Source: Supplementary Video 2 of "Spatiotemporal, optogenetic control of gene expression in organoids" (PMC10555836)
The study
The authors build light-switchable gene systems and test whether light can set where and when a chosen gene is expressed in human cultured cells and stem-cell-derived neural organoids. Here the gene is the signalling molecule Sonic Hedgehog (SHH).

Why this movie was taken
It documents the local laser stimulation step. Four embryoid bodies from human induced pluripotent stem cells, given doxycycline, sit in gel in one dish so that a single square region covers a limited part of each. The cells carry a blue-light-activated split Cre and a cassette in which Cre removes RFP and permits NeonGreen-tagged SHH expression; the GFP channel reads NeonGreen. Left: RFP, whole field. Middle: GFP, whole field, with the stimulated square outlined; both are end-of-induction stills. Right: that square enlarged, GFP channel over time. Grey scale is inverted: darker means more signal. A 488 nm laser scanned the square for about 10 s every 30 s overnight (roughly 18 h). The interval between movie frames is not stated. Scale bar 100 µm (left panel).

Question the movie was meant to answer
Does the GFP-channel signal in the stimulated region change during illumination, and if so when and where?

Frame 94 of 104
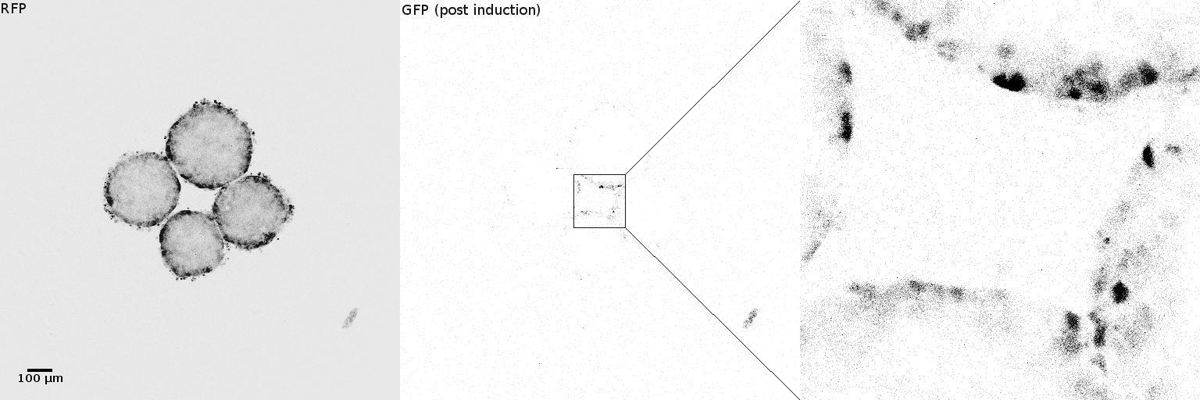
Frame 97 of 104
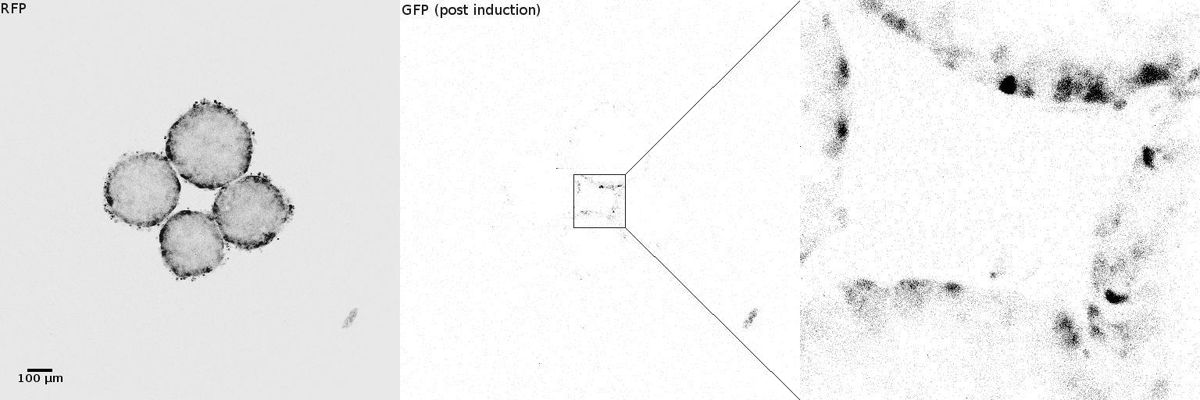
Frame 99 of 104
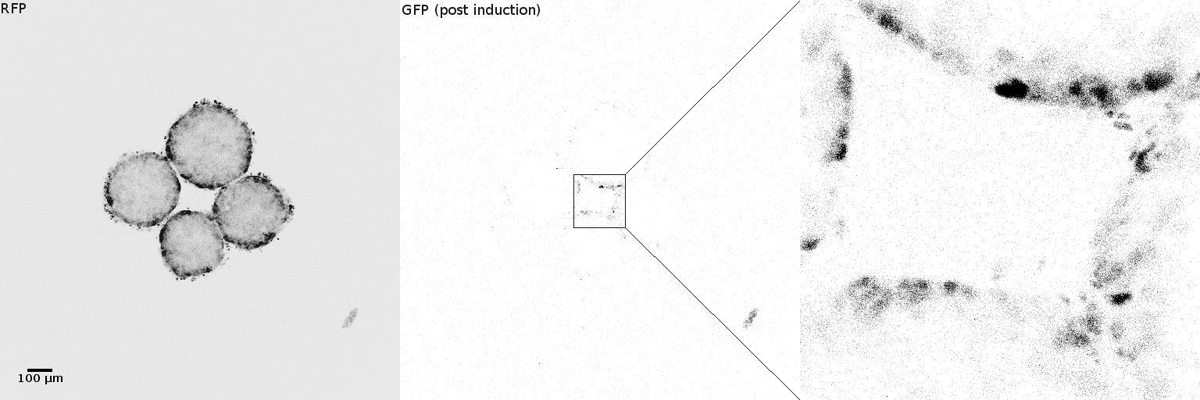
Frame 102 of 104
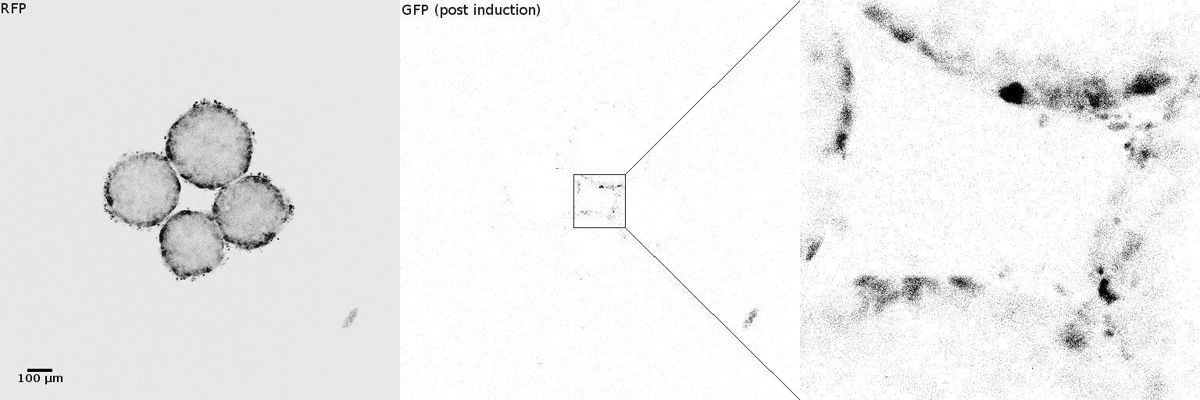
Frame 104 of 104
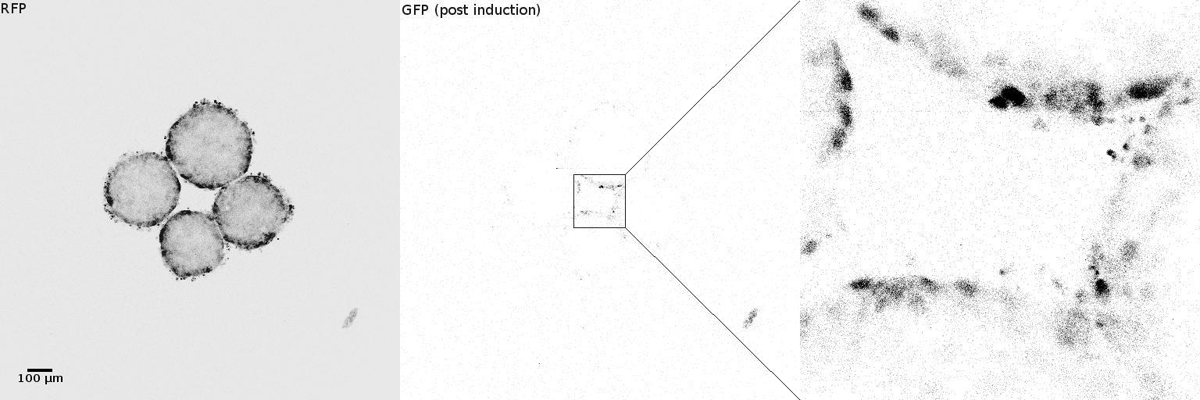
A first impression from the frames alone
Two fragment sites appear almost together where two bodies approach each other. Seen: the lens-shaped NeonGreen cell on the right-hand body keeps its outline from about frame 94 to 97, splits into two lobes at 98, grows short arms at 99 and is a group of puncta by 101-104. About 30 µm away, under the largest body's edge, a small spot at 97 becomes a hook at 98 and a set of short pieces at 99-102. Both changes start within one or two frames, in the place where the two bodies come closest. Inference: a shared local cause, such as compression, rubbing or cell extrusion as the bodies meet, could break up surface cells. The pieces could also all come from one dying cell, or phototoxicity could strike two cells by chance. The background does not predict fragments concentrated where bodies meet.

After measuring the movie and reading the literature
Cell fragments where two organoids draw close
In one movie, two groups of small glowing fragments appear almost together where two balls of stem-cell tissue draw close; specks are over-represented in that corner but also occur elsewhere and began there earlier, so ordinary break-up of dying surface cells is likelier than damage by contact, which remains untested.

What cannot be tested comes first: the paper offers no death marker, z-stack, isolated lit body or unlit time-lapse, so the cause of these fragments stays open. Everything rests on one movie and one corner.

Both reported sites are real. A compact NeonGreen object about 12 by 7 µm keeps its outline in frames 92-97, becomes two lobes at 98 and separate spots by 100-104. About 26 µm away, signal under the largest body rises from 2,500 at frame 96 to 29,200 at 99. Frames are not duplicated, and the flat piece stays in place for five frames. The apparent gap between the bodies shrinks from about 29 to 19 µm between frames 82 and 94.

Is the meeting place special? A count says partly. Of 19 linked spot tracks in frames 76-104, 7 lie in that corner, which holds 14% of the traced edge; 8 of 30 at a looser and 6 of 11 at a stricter threshold. This goes against a purely ordinary reading. The corner was picked after the fact, however, and several tracks are pieces of the same cell, so the P values of 0.05 to 0.002 overstate the case. Twelve of 19 tracks lie elsewhere, and 3 of the 7 corner tracks begin before frame 97, one lasting beside the lens cell from 85 to 92. Two onsets within one frame are common by chance: 62% with four random events, 93% with six.

Unlit outlines give a mixed answer. Attached RFP dots are no more frequent near a neighbour (4 on 104 px) than on free edge (15 on 450 px), so contact shows no excess there. But only 1 of those 19 was clearly detached. Rough unlit edges thus do not prove general shedding, and light toxicity gains weight; blue light is known to harm cultured neurons.

I favour break-up of dying surface cells without a needed role for contact, about 60%. Contact as a cause is about 20%. Nuclear fragmentation is inferred from the paper's statement that NeonGreen is nuclear. Division is unlikely, as the lobes separate along the long axis.

Fig. 2h displays the same end state without comment. The nearest papers I opened are PMC10563152, on bodies from dying cells, and PMC4388528, on extrusion during palate fusion. What is left is an unexplained time course in one lit corner.

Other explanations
1. Contact or compression: about 20%, raised. For: 7 of 19 tracks in a corner with 14% of edge; 2 onsets within frames 97-98; narrowing. Against: corner shedding from frames 84-85, when the apparent gap was about 28 µm; at frame 94 still about 19 µm in this plane; bottom/right contact has 3 of 19 tracks on about 4-5% of edge in total but 0 of 11 at the strict threshold; no RFP contact excess. Contact outside the plane or square is possible. Timing is weak evidence: 4, 6 or 8 random events in 21 frames give a pair within one frame in 62%, 93% and 99.6% of simulations.
2. Blue-light toxicity: perhaps 30% as contributor. For: overnight 488 nm; so few separate dots on unlit edges (1 of 19) fits it better than plain background shedding. Blue light lowered viability in rat cortical cultures (PMC6946540). Against: none decisive; RFP still is about 4.2 µm/px and lit and unlit edges were not comparable.
3. Loose pieces collecting in the corner: about 25% as the reason for enrichment; not tested.
4. One cell as source of all: about 15%; flat-site signal begins at 97 while the lens is whole; saturation prevents a mass balance.
5. One particle cut by the line scan: below 5%; flat piece stays put in frames 99-103.
6. Focus change for the flat site: about 20%.
7. Mitosis of the lens object: below 10%; lobes part along the long axis, then more than two pieces.
Shares overlap because 2, 3 and 6 can combine with shedding.

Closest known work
PMC10555836 (source, opened): Fig. 2h displays the end state without comment.
PMC10563152 (opened at passages): nearest for the event; dying melanoma cells in nanowells break into 0.5-2.0 µm bodies. Differs in cell type, no tissue contact, and our spots are about 3 µm at 10x.
PMC4388528 (opened at passages): nearest for the contact idea; cells are extruded as palate shelves fuse, and periderm cells are thought to die and slough off just before the shelves touch. Differs: mouse, programmed fusion, live confocal with staining.
PMC6946540 (opened at passages): blue light lowers viability of rat cortical cultures; no fragments.
PMC12390842 (opened at passages): brain-organoid light-sheet; debris only as excluded clusters.
PMC9188751 (abstract only): apoptosis and extrusion in palate fusion.
Left as new: only the time course in one lit corner of hiPSC bodies, cause unknown.

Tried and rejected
Rejected: repeated frames, compression-grid shapes, one moving particle. Withdrawn: ragged unlit edges as proof of general shedding. Unusable: ray scan for lit and near-neighbour angles, because rays can hit the next body; the RFP test inside the square, because hole filling removed the lit gap; gap values after frame 94 and one left-edge trace. Inconclusive: signal balance (saturated). A line '3 of 13' in a check is not based on a count and is not used.

